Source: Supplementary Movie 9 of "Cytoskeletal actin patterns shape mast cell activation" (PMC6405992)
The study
The authors use high-resolution live microscopy to follow the cortical actin network of rat basophilic leukemia (RBL-2H3) cells, a mast cell model, while they are activated through their FCε receptors by landing on glass coated with TNP-BSA and IgE.

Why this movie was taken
It is part of the work on which molecular players accompany actin reorganization, here the motor protein myosin-II. The cell stably expresses Lifeact-citrine (F-actin, cyan) and MRLC2-Halo with TMR dye-ligand (myosin-II, magenta); no drug is described. It is a single-panel, two-colour eTIRF-SIM view of the basal plane, so only about the lowest 100 nm next to the glass is seen, and material leaving that layer also dims. The view shows part of one cell. The paper calls very bright actin patches "actin patterns" (vortices and asters). Frames are 5 s apart; the printed clock runs from 0 to 410 s and appears to be relative to the clip, not to first contact. Scale bar 5 µm.

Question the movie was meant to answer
Where are myosin-II and F-actin relative to each other at the contact surface, and does either distribution change over time?

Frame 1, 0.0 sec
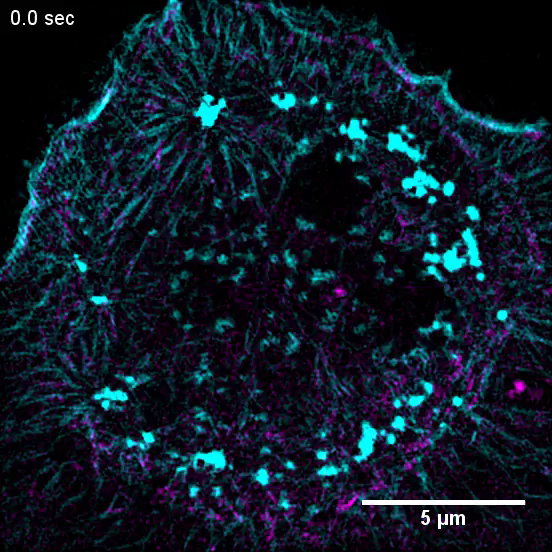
This is the underside of a mast cell already spread on antigen- and IgE-coated glass, where clustered FcεRI is known to signal through Lyn and Syk to actin regulators. In such a cortex, Arp2/3 and formins build F-actin, while myosin-II assembles into bipolar minifilaments that slide and bundle filaments once its regulatory light chain is phosphorylated. The movie asks whether that motor sits where actin is being reorganized.

The contact is already divided into zones. Much of the visible edge is smooth, with concave stretches carrying F-actin and some myosin, which suggests a margin under tension rather than rapidly advancing. Behind it lies a lamella of fine filaments. Dense actin patches form a broken ring around a filament-poor centre, and several focus radial filaments into asters, most clearly one near the upper edge. Inside the ring, F-actin forms only small, faint curls, and the darkest areas may be membrane or cortex lifted from the glass.

Myosin-II appears as scattered puncta along lamellar filaments and in a richer band around and outside the lower ring. The patches show little myosin, so motors are probably not concentrated in their cores. One frame cannot tell whether myosin gathers filaments from outside or the patches polymerize without it.

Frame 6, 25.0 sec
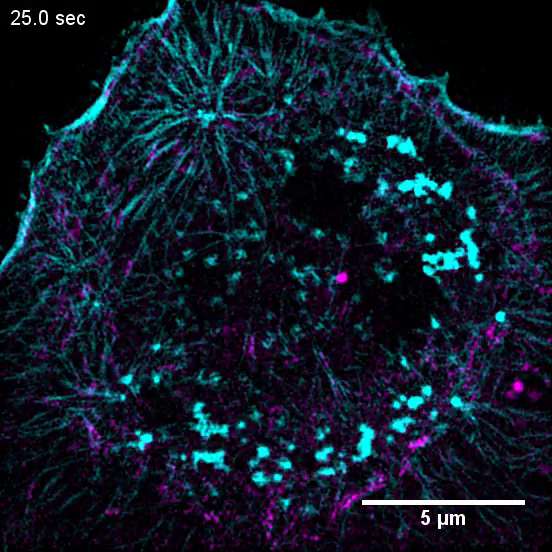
The cell is turning over its dense actin patches within tens of seconds, while the filament array around them lasts longer. The core of the large aster loses about a third of its bright area over the first 20 s, then more than half of the remainder in the next 5 s, leaving a small remnant; its radial filaments remain and still converge on the same spot. Its neighbour and the small cores on the left side of the ring also fade, whereas patches along the lower ring brighten or appear and those on the right persist. Each patch therefore seems to follow its own local balance of assembly and disassembly. Cores are probably Arp2/3-branched actin, since the study's Arp2/3 movies show the complex in such patches, and may be dismantled by cofilin; lifting off the glass is less likely at the aster, where the converging filaments stay visible.

Myosin-II is sparse around the aster core while it is bright. A few puncta appear just beside it at 20–25 s, as it collapses, too late and too few to show that motors pull it apart. Elsewhere myosin stays as puncta among the radial filaments and condenses into short streaks just outside the lower ring, probably minifilaments aligning on bundles. The edge holds its position.

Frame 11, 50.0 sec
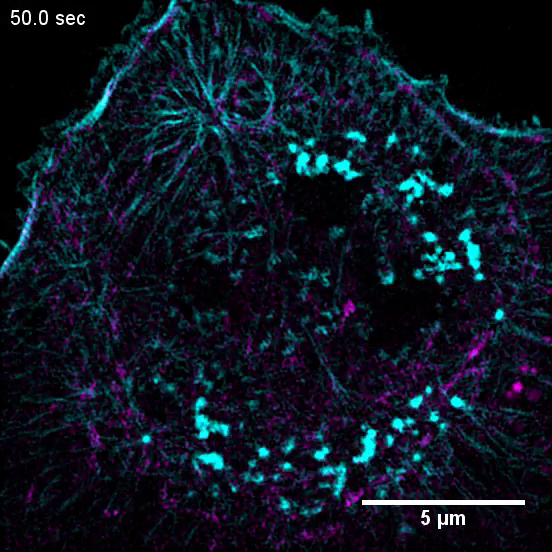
The cell is building new dense actin while old patches wane. Along the upper rim of the filament-poor hole, faint F-actin present at 25 s becomes short, bright bars by 35 s, which thicken and break into compact clumps by 50 s. Neighbouring patches farther out shrink, so the ring is renewed piecemeal. Myosin-II does not visibly collect there before or during assembly, favouring local polymerization, probably Arp2/3-driven as reported for similar HeLa patterns [PMC5316839], over motor-driven gathering, though dim motors could be missed.

The large aster's core dwindles to almost nothing and its array thins, though the remaining filaments still converge. Beside it, filaments bend into a loop, perhaps bundles buckling under motor pull. Myosin forms an arc of puncta along the loop by 35 s and reaches the emptied focus by 45–50 s, so motors enter as the dense actin leaves. Myosin also lines up into a longer streak by the lower right of the ring, while the streak below shortens.

At the upper left, thin, ragged F-actin extends past the smooth marginal bundle along more of the edge, while the bundle itself stays put: probably fresh lamellipodial protrusion, so this margin is no longer merely holding.

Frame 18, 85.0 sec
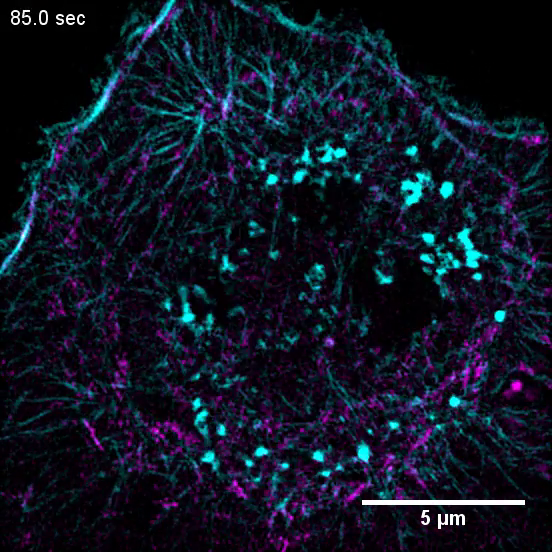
The cell is now losing dense actin along the lower ring while myosin-II grows richer around it. Patches there shrink from broad clumps to compact dots, and several disappear. From about 70 s, myosin streaks multiply beneath them, its lower-right band broadens, and new short bars appear at the lower left, suggesting more minifilament assembly or alignment. Some apparent gain could be cortex settling closer to the glass. The motors still mostly lie beside patches, so the timing doesn't show that contraction dismantles them.

At the coreless aster, the motors that arrived as the core faded thicken into clusters at the focus from 65–70 s. Motors can therefore occupy an aster centre without a dense core; they may help hold the remaining array together. The adjoining loop has opened. A round myosin spot inside the ring, without matching F-actin, shifts about 2 µm toward the lower ring by 55 s, faster than the network around it moves, and is probably a vesicle or aggregate.

Actin assembly continues elsewhere: a faint curl at the inner left brightens into a curved patch from 75 s, without obvious myosin enrichment, so the left side of the ring now lies about 3 µm farther inward than at the start. Ragged F-actin also now extends past the upper-right marginal bundle, probably new lamellipodial protrusion.

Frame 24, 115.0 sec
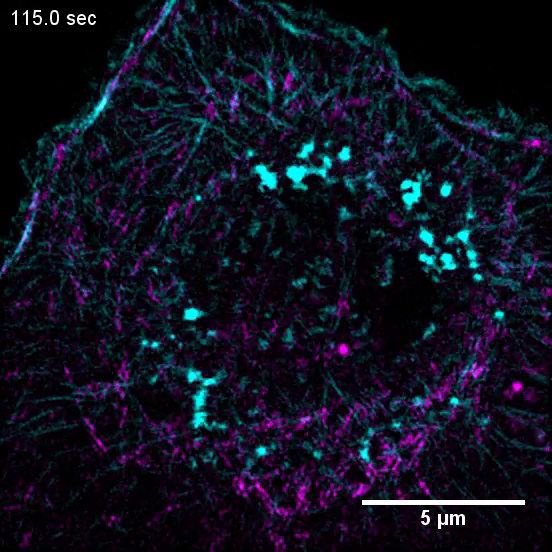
The cell is now segregating its basal cortex more clearly: myosin-II spreads through the lower lamella while dense actin is rebuilt along the upper and left ring. Most lower patches shrink or fade, and from about 100 s the myosin streaks there multiply into a mesh surrounding the remnants. This strengthens the earlier impression of motor recruitment or minifilament assembly, although cortex settling closer to the glass could contribute.

Along the upper rim, short bars thicken and merge into larger clumps by 105–115 s. At the lower left, separate dots give way to a branched, elongated patch. Neither shows obvious myosin enrichment, again favouring local polymerization. The inner-left curved patch condenses to a compact dot.

The aster's array thins further while myosin clusters remain near its focus, so motors alone do not preserve it intact. The round myosin spot that had shifted toward the lower ring brightens by 90 s and then stays almost still, again without matching F-actin, as a docked vesicle or an aggregate might rather than a contractile minifilament array.

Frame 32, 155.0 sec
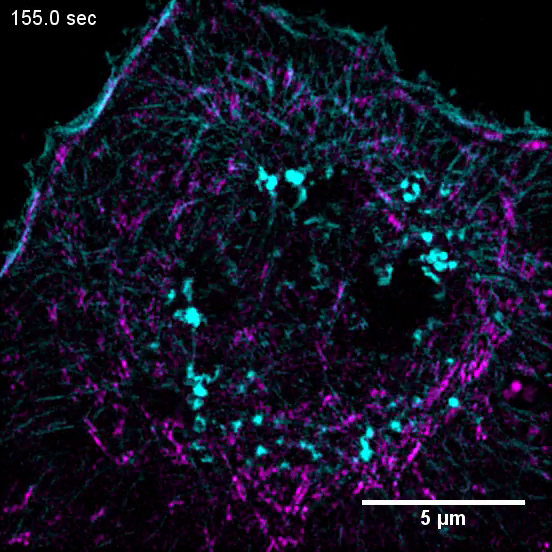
The cell is now organizing myosin-II into ordered arrays around its patch ring. At the lower right, scattered motor streaks thicken and align side by side between about 135 and 155 s, resembling the minifilament stacks known from stress fibres [PMC7109629]. This local ordering favours motor assembly or alignment on bundles, although settling cortex could still brighten it. A separate myosin bar forms beside the right-hand patches by 130 s and persists, again next to dense actin rather than in it.

Dense actin keeps turning over. The outer clumps of the upper rim disappear by about 135 s, while F-actin curls move inward into the upper filament-poor hole. One right-hand patch becomes a small ring with a hollow centre, perhaps a core coming apart or a switch between aster-like and vortex-like forms. Meanwhile, dots multiply along the lower ring despite the surrounding myosin, so motor enrichment there does not prevent patch assembly, weakening any link to the earlier loss.

The large aster is reduced mainly to its left-hand filaments, which still meet at the old focus, with myosin spread along the upper lamellar filaments beside them. The round myosin spot stays bright to 125 s and vanishes by 135 s, consistent with a vesicle or aggregate leaving the basal layer or dispersing.

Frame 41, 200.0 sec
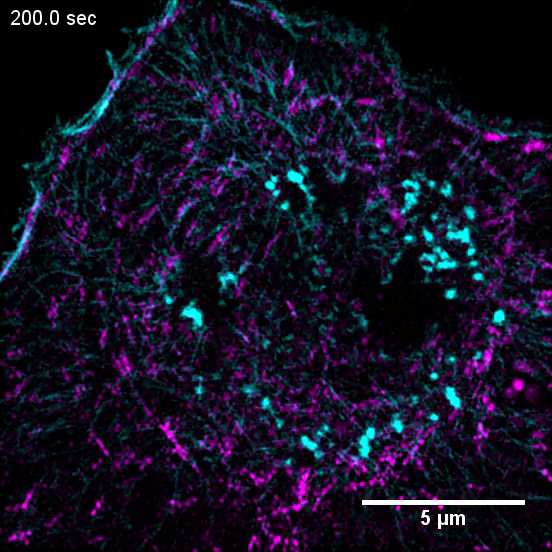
The cell is shifting dense-actin assembly toward the right of its patch ring and partly dissolving the ordered myosin-II array at the lower right. Right-hand clumps give way to a wider field of small dots, most clearly between 185 and 200 s, while the elongated lower-left patch shrinks after 180 s and is nearly gone by 200 s. Patch fragmentation and new nucleation could both contribute.

The aligned myosin streaks stay strong until about 170 s, then thin and scatter, so these stacks last only tens of seconds. As they wane, one neighbouring patch lengthens and another appears at the band's outer end by 180–185 s. Motors may have been restraining assembly there, but patches along the lower ring persist beside abundant myosin, so local exclusion is only a guess.

Myosin is redistributed rather than simply lost: a streak at the lower left strengthens by 185–200 s. At the upper-right margin, the smooth F-actin bundle becomes fainter and more ragged, probably loosening, while myosin condenses into short segments farther along it.

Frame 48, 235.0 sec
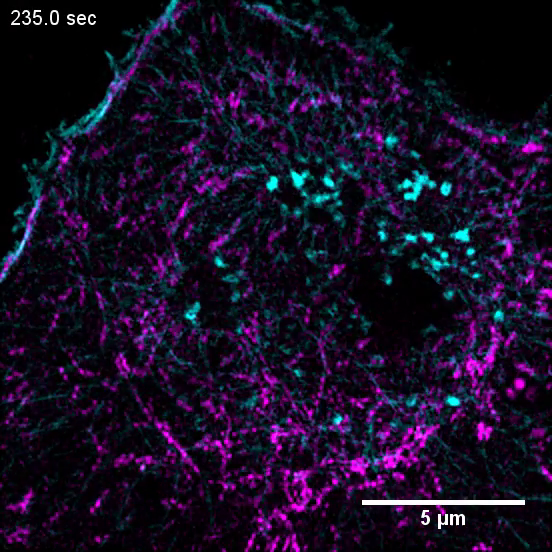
The cell is replacing dense actin along the lower ring with a myosin-rich filament network. The patches there are still compact at 210 s, but by 220 s most have shrunk or opened into thin strands, and by 235 s only a few dots remain. Myosin-II beside them begins strengthening by about 210 s and forms a thick band by 220 s, so the array that waned before 200 s has re-formed, without the same tidy side-by-side stacks. Motors may help pull patches apart or simply occupy filaments left as branched actin disassembles; the near-simultaneous timing cannot separate these.

Myosin puncta also line up along thin filaments inside the ring from about 220 s, and the lower-left streak lengthens along a line, probably minifilaments loading onto bundles. Settling cortex could add to this gain, but it would not by itself explain the patch loss.

Upper-rim patches dim by 220 s, then rebuild and spread by 235 s without obvious myosin enrichment, while the right-hand dot field thins.

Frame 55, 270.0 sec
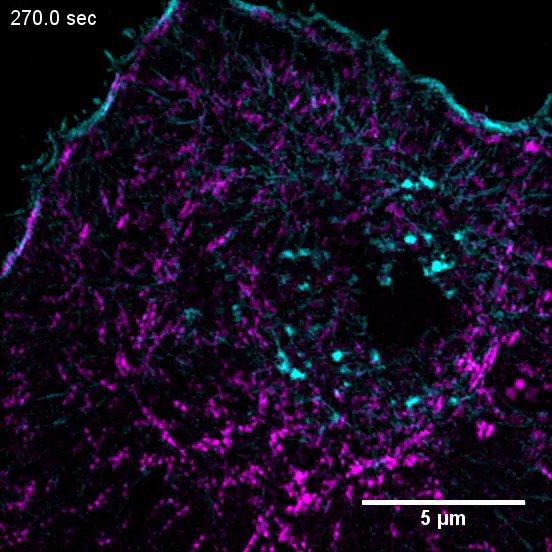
The cell is moving its zone of dense-actin assembly inward as the upper rim empties, while the outer lower ring stays largely given over to myosin-rich filaments. Dots appear near the myosin band from 240 s. By 260 s the main new patches, some elongated, stand 2–3 µm inside the former lower ring, without obvious myosin enrichment beforehand, again favouring local nucleation. The upper-rim patches hold until about 250 s, then disappear by 265 s, leaving fine filaments; this argues against the whole cortex lifting away. On the right, dots thin out while one clump beside the dark hole becomes compact. The area enclosed by patches is now well under half of what it was at the start, as if a patch-bearing front were closing over the filament-poor centre with myosin spreading behind it.

Myosin-II again aligns into longer parallel streaks at the lower right by 260–270 s, so this site can rebuild stacks. Meanwhile the long lower-left line breaks into shorter clusters.

At the upper-right margin, ragged F-actin gives way to a smooth, bright arc by 260 s, with myosin segments just inside it. The protrusion has probably consolidated into a new tensioned edge, with actin bundling ahead of any clear myosin gain.

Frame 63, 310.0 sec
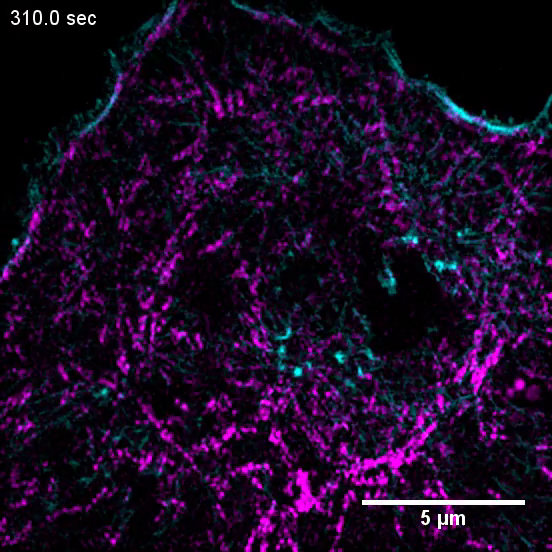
The cell is now losing most of its dense actin patches while myosin-II gathers into longer, more continuous arrays around them. The outermost upper-right patches are nearly gone by 290 s. Patches on the left side of the ring brighten until about 285 s, then fade by 305 s, so they live only tens of seconds. The lower cluster splits into dots that shrink, one leaving a thin curl. Beside the dark hole, a clump stretches into a hook, then a small hollow loop by 305 s, suggesting that filaments remain as a dense core comes apart.

Myosin-II streaks at the lower right thicken from about 285 s and persist, while the band below condenses into a nearly continuous arc. Short motor bars also line up side by side in the upper lamella, so ordering is no longer confined to the patch ring. Minifilaments are probably aligning on bundles there. Fading patches show no obvious motor invasion, which favours local disassembly, possibly with filaments feeding the surrounding network.

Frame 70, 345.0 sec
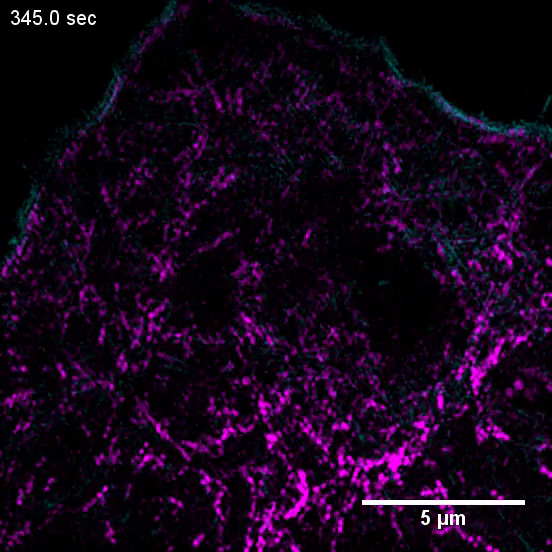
The cell has now cleared almost all dense actin from its patch ring, leaving a thin cortex occupied mainly by myosin-II. The loop and compact patches around the dark hole dissolve first, mostly by 320 s, leaving fine filaments on the right. The lower dots shrink to faint remnants by 330 s and are essentially gone by 335 s. Unlike in earlier rounds, no new patches replace them, which suggests that nucleation has dropped around the whole ring, perhaps through weaker Arp2/3 activation or because the patch-bearing front has run out of bare contact to cover. Focus loss or bleaching alone is unlikely: the whole field, margin included, dims at 315 s, but by 325 s the marginal bundle is as bright as before while the patches have not recovered. The dimming at 345 s is again shared across the field.

Myosin-II holds its thick bands below and to the right, and puncta occupy the former patch sites more by about 330 s. The motor network therefore doesn't need patches to persist. Motors probably load onto the remaining filaments, since their spread accompanies or follows the fading rather than clearly preceding it.

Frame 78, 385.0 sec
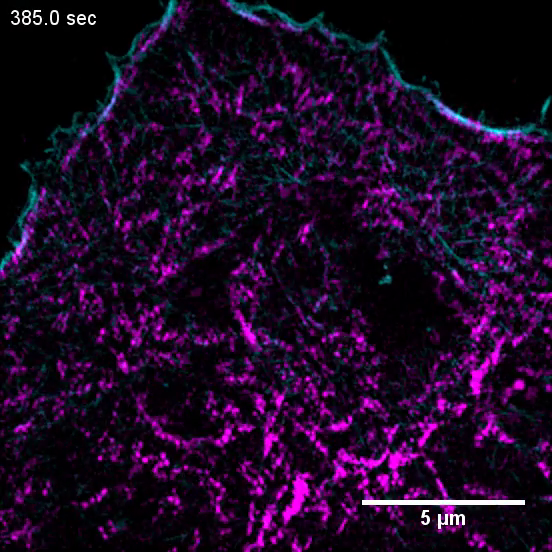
The cell keeps its contact surface in a patch-free, myosin-rich state. From 345 to 360 s both signals are dim and soft, then edge and interior sharpen together at 365 s, most simply a focus recovery. The dense ring patches do not return with it, so their loss was real. Fine filaments do reappear across the upper and right lamella, so the cortex at 345 s was less depleted than my last note implied. Nucleation of dense patches has probably stayed low while the linear filament network persists. The exception is a small actin clump at the edge of the dark hole, without obvious myosin.

Myosin-II stays in its thick lower and right-hand bands, whose bars become more compact, and a streak inside the former ring lengthens and strengthens by 380–385 s, probably minifilaments gathering on a bundle. At the margin, F-actin forms a thin outer rim with short spikes, with myosin mostly just inside it or overlapping the smooth concave bundles, consistent with protrusive actin outside a contractile band.

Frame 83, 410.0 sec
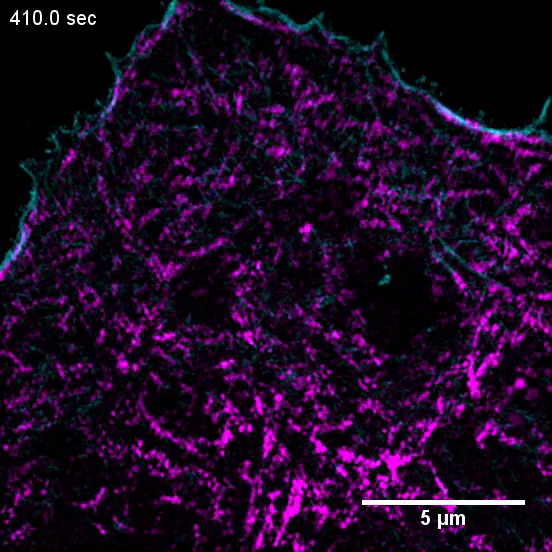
The cell ends the clip still in its patch-free state, but the myosin-II network keeps remodelling, so losing the patches has not frozen the cortex. The streak inside the former ring shortens and breaks into puncta by 410 s. The thick lower bar separates into thinner, roughly parallel strands between about 400 and 410 s without losing myosin overall, while the right-hand bar and the curved band at the lower left persist. Minifilaments are probably spreading along neighbouring bundles rather than leaving them.

Dense actin has not returned: the small clump at the dark hole barely changes, while fine filaments remain in the lamella and beside the hole, where a few run as long, bundle-like strands with myosin nearby. Patch nucleation therefore still seems low, although linear actin persists. The margin mostly holds its shape.

Across the clip, myosin-II lies mainly beside patches and spreads as they disappear. That is compatible with motors replacing patches or dismantling them; without perturbing myosin, the movie cannot decide.

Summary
The mast cell's antigen-bound cortex combines short-lived dense actin patches, a longer-lived filament network and myosin-II that probably works as minifilaments on that network. At 0 s, patches form a broken ring and sparse motors lie along lamellar filaments. The large aster loses most of its core by 25 s, but its array outlasts it, with left-hand filaments still meeting at the old focus at 155 s. Patches then disappear and re-form in different sectors within tens of seconds. Local myosin does not rise beforehand and tends to dip as they form, which suggests local nucleation, probably by Arp2/3. The patch-bearing zone also closes inward, its enclosed area shrinking from about 140 µm² at 0 s to 90 at 200 s and 30 at 300 s.

From about 70 s, myosin-II builds up around the lower ring. It aligns into side-by-side stacks by 135–155 s, scatters by 200 s and realigns by 260–270 s. After 285 s patches fade without lasting replacement, and the ring is nearly clear by 335 s. Myosin-II then occupies most of the contact, except the persistent dark hole, and keeps remodelling to 410 s, while fine filaments persist and F-actin stays strongest at the margin, with myosin on or just inside it.

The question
The movie answers this partly. For position the answer is fairly clear: myosin-II lies on fine filaments, marginal bundles and bands around the dense patches, with little in their cores; from 100 to 220 s it is richest about 0.4–0.8 µm from patch edges (0, 85, 200 s). Both distributions change: F-actin goes from many bright patches to almost none, while myosin-II signal roughly doubles, from sparse puncta in an outer ring to dense bars and a network across the contact (0, 200, 310, 410 s). Myosin rises well before the final patch loss, and patches still form beside it at 155 and 260 s, so enrichment alone does not suppress them; individual patch losses show no consistent local motor rise. A stationary myosin spot keeps its brightness apart from brief field-wide dips, so focus or illumination does not explain the gain, although local settling of the cortex might add to it and bleaching may exaggerate the slow F-actin decline. Without perturbation or a second cell, cause remains open.

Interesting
1. The large aster's array outlives its core by about two minutes, and motors appear beside the core as it collapses (20–25 s), reach the focus by 45–50 s and thicken there by 70–95 s. Core and array may be separately maintained, perhaps by Arp2/3 and by formins with crosslinkers; in HeLa cells similar patterns depend mainly on Arp2/3, not myosin [PMC5316839]. I am confident of the sequence, not whether motors help disperse the core. Acute CK-666, SMIFH2 (which can also inhibit myosins) or blebbistatin treatment could test it.

2. Myosin stacks assemble, scatter and re-form at the same lower-right site. This could reflect a persistent bundle or local Rho activity that recruits motors repeatedly. I am moderately sure of the recurrence. A RhoA sensor with ROCK inhibition, plus a membrane marker to control for height, would test it.

3. Patch formation stops around the whole ring by about 335 s while F-actin continues at the margin. The loss is clear; the reason is a guess. The inward-closing patch zone suggests that patches mark a front rebuilding the cortex over the filament-poor centre and end when it closes; in the study's Arp2/3 movie, F-actin likewise closes over such a centre with Arp2/3-rich patches at its inner border. Alternatively, receptor signalling to nucleators may have declined, or the edge may compete for actin or Arp2/3. Imaging Syk, N-WASP and Arp2/3 together, or adding soluble hapten early to displace the antigen, could separate these.

